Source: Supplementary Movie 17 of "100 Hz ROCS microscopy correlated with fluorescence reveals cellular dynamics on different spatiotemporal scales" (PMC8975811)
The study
The authors develop rotating coherent scattering (ROCS) microscopy, a fast label-free laser-scattering method, combine it with fluorescence and test it on several kinds of living cells.

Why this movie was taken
It is the mast cell example. Primary mouse peritoneal mast cells, cultured and coated with anti-DNP IgE, were stimulated with DNP-HSA to trigger degranulation and filmed near the coverslip with two cameras in parallel. Left (gray): TIR-ROCS, acquired at 100 Hz; brightness reports light scattering, strong for vesicles and weak for flat, uniform membrane. Right (dark red to yellow): TIR fluorescence, acquired at 5 Hz, of avidin-FITC in the buffer, which binds the proteoglycan matrix of exocytosed granules. The panel assignment is inferred from their appearance. The printed clock runs from 10.00 to 49.50 s, about 0.5 s per frame; its zero is not defined, and the paper gives the delay after stimulation as both 10 s and one minute. No scale bar.

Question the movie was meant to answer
What changes, if any, occur at the mast cell surface after stimulation in the scattering and avidin signals, where, and how do the two channels compare in time?

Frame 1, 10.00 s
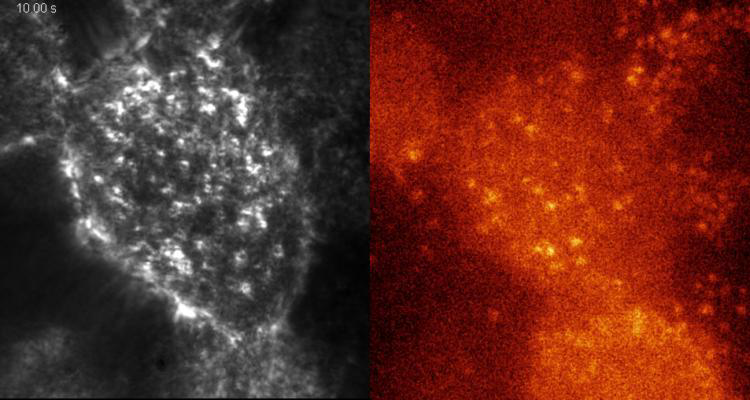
The central mast cell lies against the coverslip with its secretory granules packed near the basal membrane. These granules, probably the source of most of the strongly scattering spots and clumps across its footprint, store histamine and proteases on a heparin-rich proteoglycan matrix. From other work, DNP-HSA cross-links IgE held on FcεRI, Lyn and Syk signal through PLCγ to raise calcium, and SNAREs fuse granules with the plasma membrane or with one another. The opened pore admits water and ions, the matrix swells, and mediators leave. Avidin, kept outside, can reach heparin only once a granule opens, so a new avidin spot reports exposed matrix, while scattering can show the granule's motion and structural change around that moment.

At this first time point the cell still holds many scattering bodies, a few of them ring-like, and its margin scatters strongly along one side. Avidin already marks a modest number of puncta beneath this cell and more on its neighbours, so some matrix is already exposed. Whether the antigen caused this or it was released earlier, one frame cannot say. The diffuse avidin-channel haze over the cell footprints is probably nonspecific binding or autofluorescence, not exocytosis. The test is whether scatterers change as new avidin puncta appear, and which comes first.

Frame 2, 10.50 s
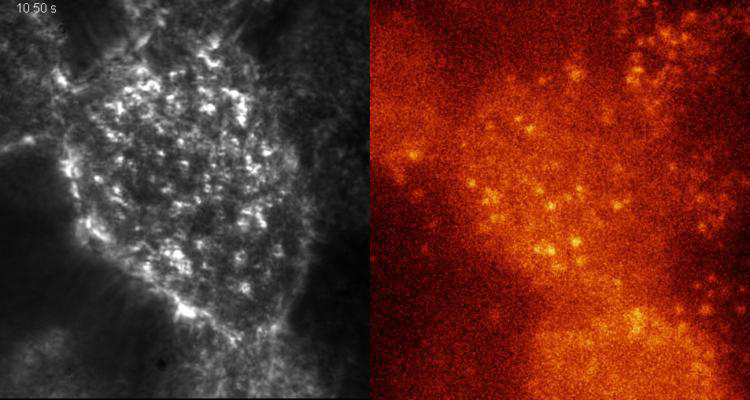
The mast cell opens no clearly new granule in this half second. The avidin-marked matrices under it and on its neighbours stay where they were, and the small brightness differences, including a slightly stronger spot near the upper margin, are no larger than noise between frames. Exposed matrix that neither drifts nor disperses is probably still held in its fused granule pocket or stuck to the cell surface or coverslip. In other work, the heparin proteoglycan core often remains there after soluble histamine has left.

The scattering granules also keep their arrangement almost spot for spot, so the cell is not moving its granule store over this interval. They are probably docked or caged by cortical actin, although movements faster than this sampling would be missed. This stillness gives a baseline: a scatterer that later vanishes or changes abruptly would stand out against it.

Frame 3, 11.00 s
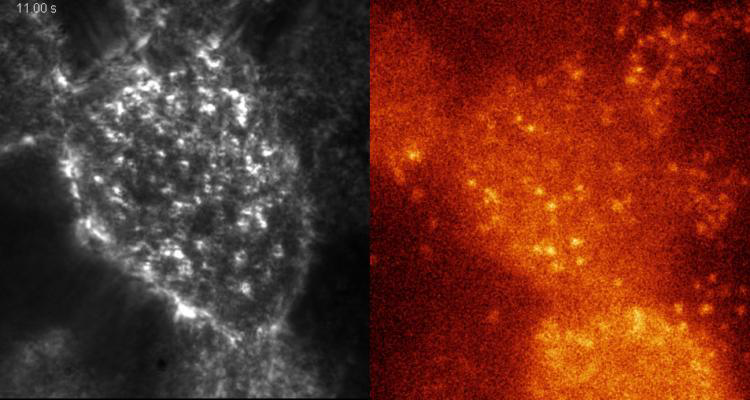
The mast cell loses a bright scatterer within this half second, probably because one granule has opened. In the cluster near its lower left margin, a spot that held steady at 10.00 and 10.50 s falls to less than half its brightness by 11.00 s and leaves a rounded dark gap, while the granules around it stay put. So sudden a loss without drift fits a granule whose matrix takes up water and scatters less, though a rapid step away from the glass would look the same at this sampling. Avidin shows no new spot at the gap, so exposed heparin is not demonstrated there.

The lower neighbour brightens by about a fifth in avidin, but the left and right neighbours gain about a tenth or less and the central cell about a twentieth in the same frame. A rise shared by all cells, without sharp new puncta, is better explained by stronger illumination that is uneven across the field than by granule opening in one cell. The exposed matrices under the central cell stay in place.

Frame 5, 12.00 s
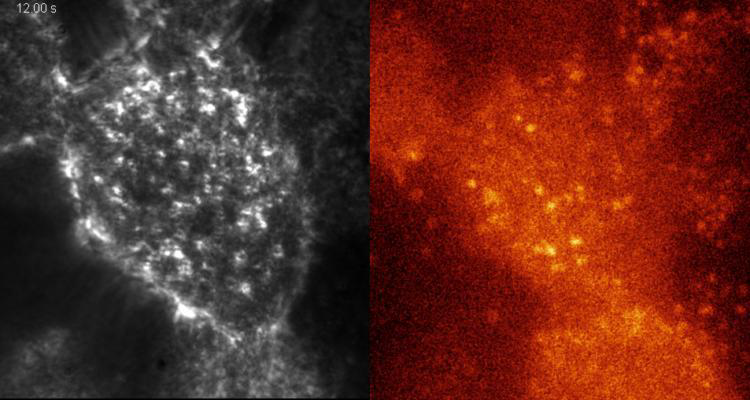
The central mast cell loses more scatterers within this second, one or two at a time. At 11.50 s a scatterer in its right upper part weakens, and at 12.00 s two small neighbouring ones in the upper middle drop by about a third and a quarter between consecutive frames. Together with the gap opened at 11.00 s, which stays empty, this suggests that individual granules are changing state while the rest remain docked. Granules swelling after fusion would do this, and granules stepping back from the glass could too. No avidin spot appears at any of these sites, so the scattering change alone does not prove release.

The lower neighbour loses its extra avidin signal, and the other cells dim in the same frames with their puncta still in place. The shared rise and fall fits fluctuating illumination better than a burst of granule opening in one cell. The older matrices under the central cell remain anchored.

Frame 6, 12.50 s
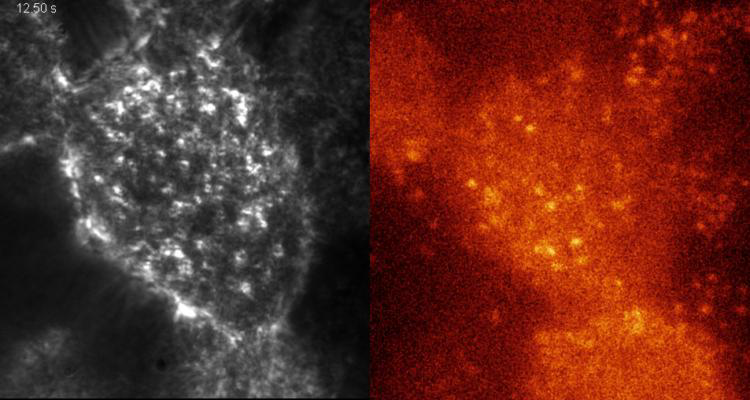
The central mast cell pauses, with no granule opening that avidin can detect and no further abrupt loss of scatterers in this half second. The gaps left at 11.00 and 12.00 s do not refill, so the scatterers lost there were not just flickering. Losses that come singly, with still intervals between, fit granules acting independently better than the whole membrane moving.

The same exposed matrices stay beneath the cell, including the close pair near its lower left margin and the two in its upper part, and none spreads or drifts. They have now held position for 2.5 s, which fits heparin matrix retained in its fused pocket or stuck to the surface better than material diffusing away. The neighbours' avidin patches also keep their size, so nothing suggests that those cells open granules here.

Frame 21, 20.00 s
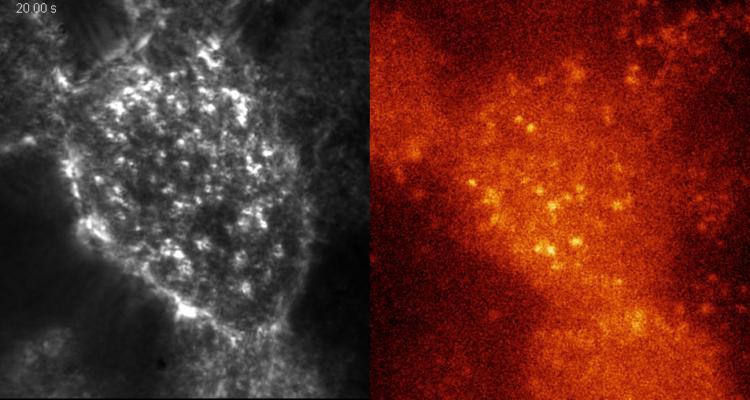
The mast cell loses about six more scatterers in separate steps, so granules are changing one at a time well before any general thinning. Sites in the upper left, beside the lower left cluster and on either side of the lower right centre drop abruptly between consecutive frames at 14.50, 16.00, 17.00 and 19.00 s. The two lost at 19.00 s help widen the darker area below the cell's centre.

Avidin changes with them, but downward. An established punctum to the right of the close pair fades almost to nothing between 16.00 and 17.00 s, as the scatterer at the same place drops at 16.00 s. At 19.00 to 19.50 s small dark patches form in the avidin haze where the two lower scatterers vanish. One interpretation is that an opened granule swells, diluting or shedding its matrix and displacing the hazy material around it. Withdrawal of the granule from the evanescent field is the alternative.

No new punctum appears. The close pair brightens gradually, along with the haze under the cell. The neighbours' broad avidin fluctuation recurs about every 2.5 s in all cells, which identifies it as illumination.

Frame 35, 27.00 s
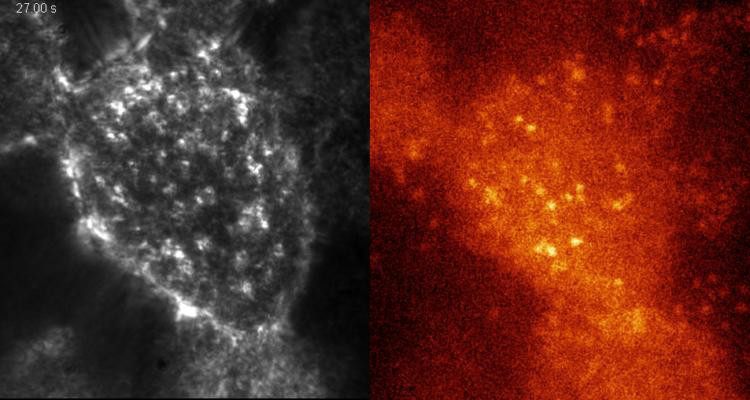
The mast cell goes through its busiest period of granule change, with about 22 scatterers lost in abrupt steps in 7 s. The losses run from the lower middle at 20.50 s through the right centre at 21.00 to 25.00 s and on toward the upper right, each usually complete within one frame, while the clusters along the upper margin largely remain. Their grouping in one region suggests that granules there became ready together or that one opening favours the next, as in compound exocytosis, but no granule is seen joining another. The strongly scattering margin keeps its brightness, so the cell is not lifting off the glass.

Avidin adds no clear new punctum. At many of the vacated sites the haze instead develops a small dark patch at about the same time or up to about a second later. If the haze is fluorescence inside or around the cytoplasm, a swelling granule would displace it and look dark, much as intact granules exclude soluble GFP in other mast cells (PMC4800307). This is an inference, and a granule that withdrew would leave the plane too. Meanwhile the haze under this cell, and the older anchored puncta, continue to brighten slowly.

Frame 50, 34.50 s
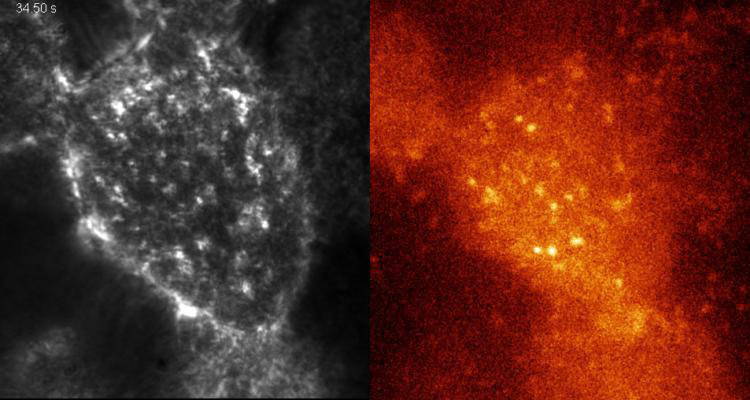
The mast cell continues to lose scatterers in steps, and three avidin puncta dim sharply as scatterers beside them disappear. A large part of the lower left cluster goes at 28.50 s, others near the right edge and right centre at 29.00 s and in the upper and central parts at 30.50 to 31.00 s. The margin stays unchanged.

One central punctum falls to half at 28.50 s after its scatterer weakens at about 27.00 to 27.50 s, its faint neighbour fades by about 31.00 s, and the brightest central punctum halves in one frame at 32.50 s and shifts slightly, following a scattering loss next to it at 31.00 s. Matrix that is dispersed, pulled back or pushed aside as a nearby granule opens would explain this.

The left spot of the close pair is the best candidate for a gain. It brightens by about half within roughly 2 s of the lower left loss, as avidin reaching newly accessible matrix might do, though the haze darkens just beside it and the spot was already present, so matrix shifting closer to the glass is also possible. Across the cell, scattering losses match local avidin loss more often than avidin gain.

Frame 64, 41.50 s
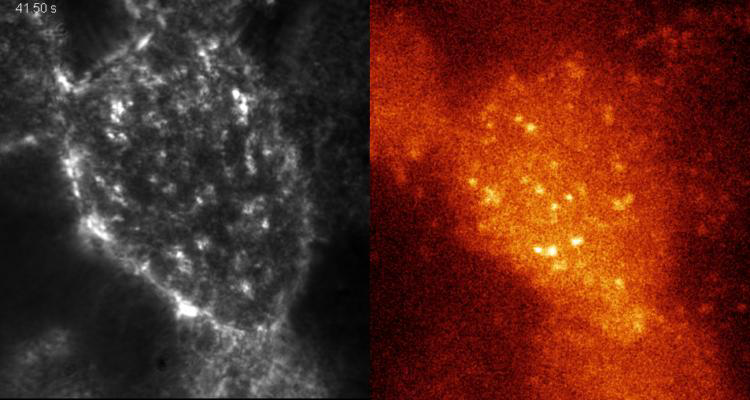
The mast cell loses about 15 more scatterers, including the largest single patch so far. At 35.50 s a broad group in its upper left drops to under half its brightness between two frames, together with a scatterer in the upper middle. One frame to two later, a cluster further to the left roughly doubles in brightness. Granules that open into one another or swell against their neighbours could produce this linked loss and gain, but interference between nearby scatterers could also change their apparent brightness. Further steps follow at the right centre, at the lower right at 38.50 to 39.50 s, and at 40.00 s in the upper right group, which shrinks to a compact cluster. The margin persists, so the cell has not simply lifted off the glass.

Avidin gains no new punctum. The small patch beneath the close bright pair was already present at the start and only brightens a little with the haze. A faint punctum in the left centre disappears at 40.50 s, where a scatterer was lost at 38.50 s. The apparent delay between the channels, near zero at 14.50 s, about 1.5 s around 31.00 s and about 2 s here, grows steadily, so the two recordings probably drift apart in time and the delay should not be read as biology.

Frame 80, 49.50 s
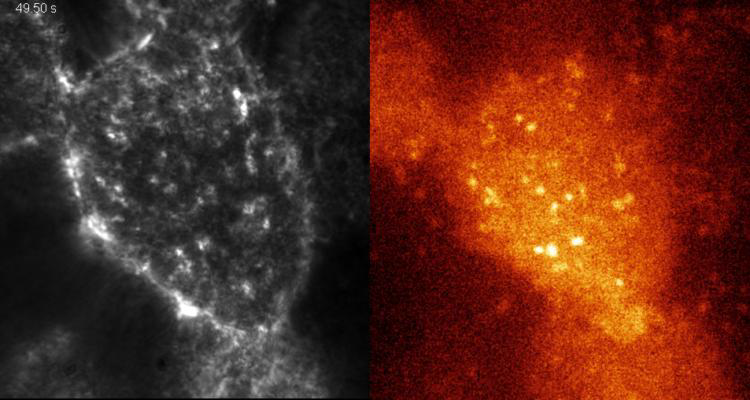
The mast cell loses another whole cluster of scatterers in its upper left, the one that brightened at 36.50 s, in a single step at 43.50 s, while several smaller steps clear the right side. It falls to about a third of its brightness and does not return, whereas the group just below it stays, which argues against the whole membrane lifting. Scatterers near the upper right edge go mostly between 42.00 and 43.50 s, and few clear losses follow, so the activity seen here is slowing or the visible store is running down. Compound fusion, with granules opening into one another and swelling, could clear a cluster at once, as could its retreat from the glass. Avidin shows only a faint curved patch near that place, too weak to decide.

The older matrices mostly stay anchored. The haze under this cell is now about a third brighter than at the start, and the rise stops sharply at the cell's outline while the lower neighbour has not brightened. Something avidin-labelled or fluorescent therefore probably accumulates under or in this cell, perhaps as many small surfaces open to the buffer, although a change in autofluorescence or in the membrane gap is not excluded.

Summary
Antigen-cross-linked IgE on FcεRI is known to raise calcium and drive granule fusion in mast cells. An opened granule's heparin-rich matrix takes up water and swells, which probably lowers its scattering, and avidin can then bind it.

From 11.00 s onward the cell loses scatterers in abrupt steps, mostly within one 0.5 s frame: about 65 clear ones by the end, three of them before 12.50 s and 22 between 20.00 and 27.00 s. Large groups go at 35.50 and 43.50 s. By 49.50 s mean scattering in the upper and central footprint has fallen by about a third, while the cell's margin is as bright as before, so fading illumination or lift-off of the whole cell does not explain it.

Avidin shows no secure new punctum. Older matrices stay anchored and brighten slowly, some fade beside scattering losses, and the haze under this cell rises by about a third, bounded by its outline. The cell probably opens granules piecemeal, although some may have retreated unfused.

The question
The movie answers in large part. Scatterers disappear across the upper and central cell (compare 10.00, 27.00 and 49.50 s). The avidin signal does change at those places, but as a small local loss: at 24 of 59 sites it falls by more than 5% relative to its surroundings, at one it rises by that much, and sites with shuffled times show no such effect. Clear examples are the puncta lost near 16.00, 28.50, 32.50 and 40.50 s.

The avidin loss follows the scattering loss by almost nothing near 14.50 s and by about 2 s near 40.00 s. A delay that grows with the clock probably reflects recordings that drift apart, so the two changes may well be simultaneous and which leads remains unresolved. A companion movie of the same cell shows the losses of about 20.50 to 27.00 s on a clock running about five times faster, so absolute rates are also uncertain. Without an unstimulated control or a defined clock zero, the movie cannot show that antigen caused the changes. The neighbours' avidin fluctuation, about every 2.5 s in all cells, is probably illumination.

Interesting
1. Scatterers hold position for seconds and then vanish between consecutive frames. Abrupt loss without visible drift favours fusion and swelling over slow retreat; I am moderately confident. The full 100 Hz record, with a pH-sensitive granule-membrane reporter, could test this.

2. Avidin darkens where a granule's scattering vanishes, the opposite of simple labelling of newly exposed matrix. A swelling granule may displace fluorescent material, as intact granules exclude soluble GFP in other mast cells (PMC4800307), or its matrix may be shed or withdrawn. The loss is clear, its cause uncertain. A cytoplasmic dye together with a granule-membrane marker and well synchronised cameras could separate these options.

3. When the upper left group vanishes at 35.50 s, a cluster nearby doubles in brightness within about 1 s and then itself vanishes at 43.50 s. Granules may push or fuse with their neighbours, as in compound exocytosis. Confidence is low, since interference between scatterers could also do this. Tracking dual-labelled granule membrane and contents in three dimensions would help.

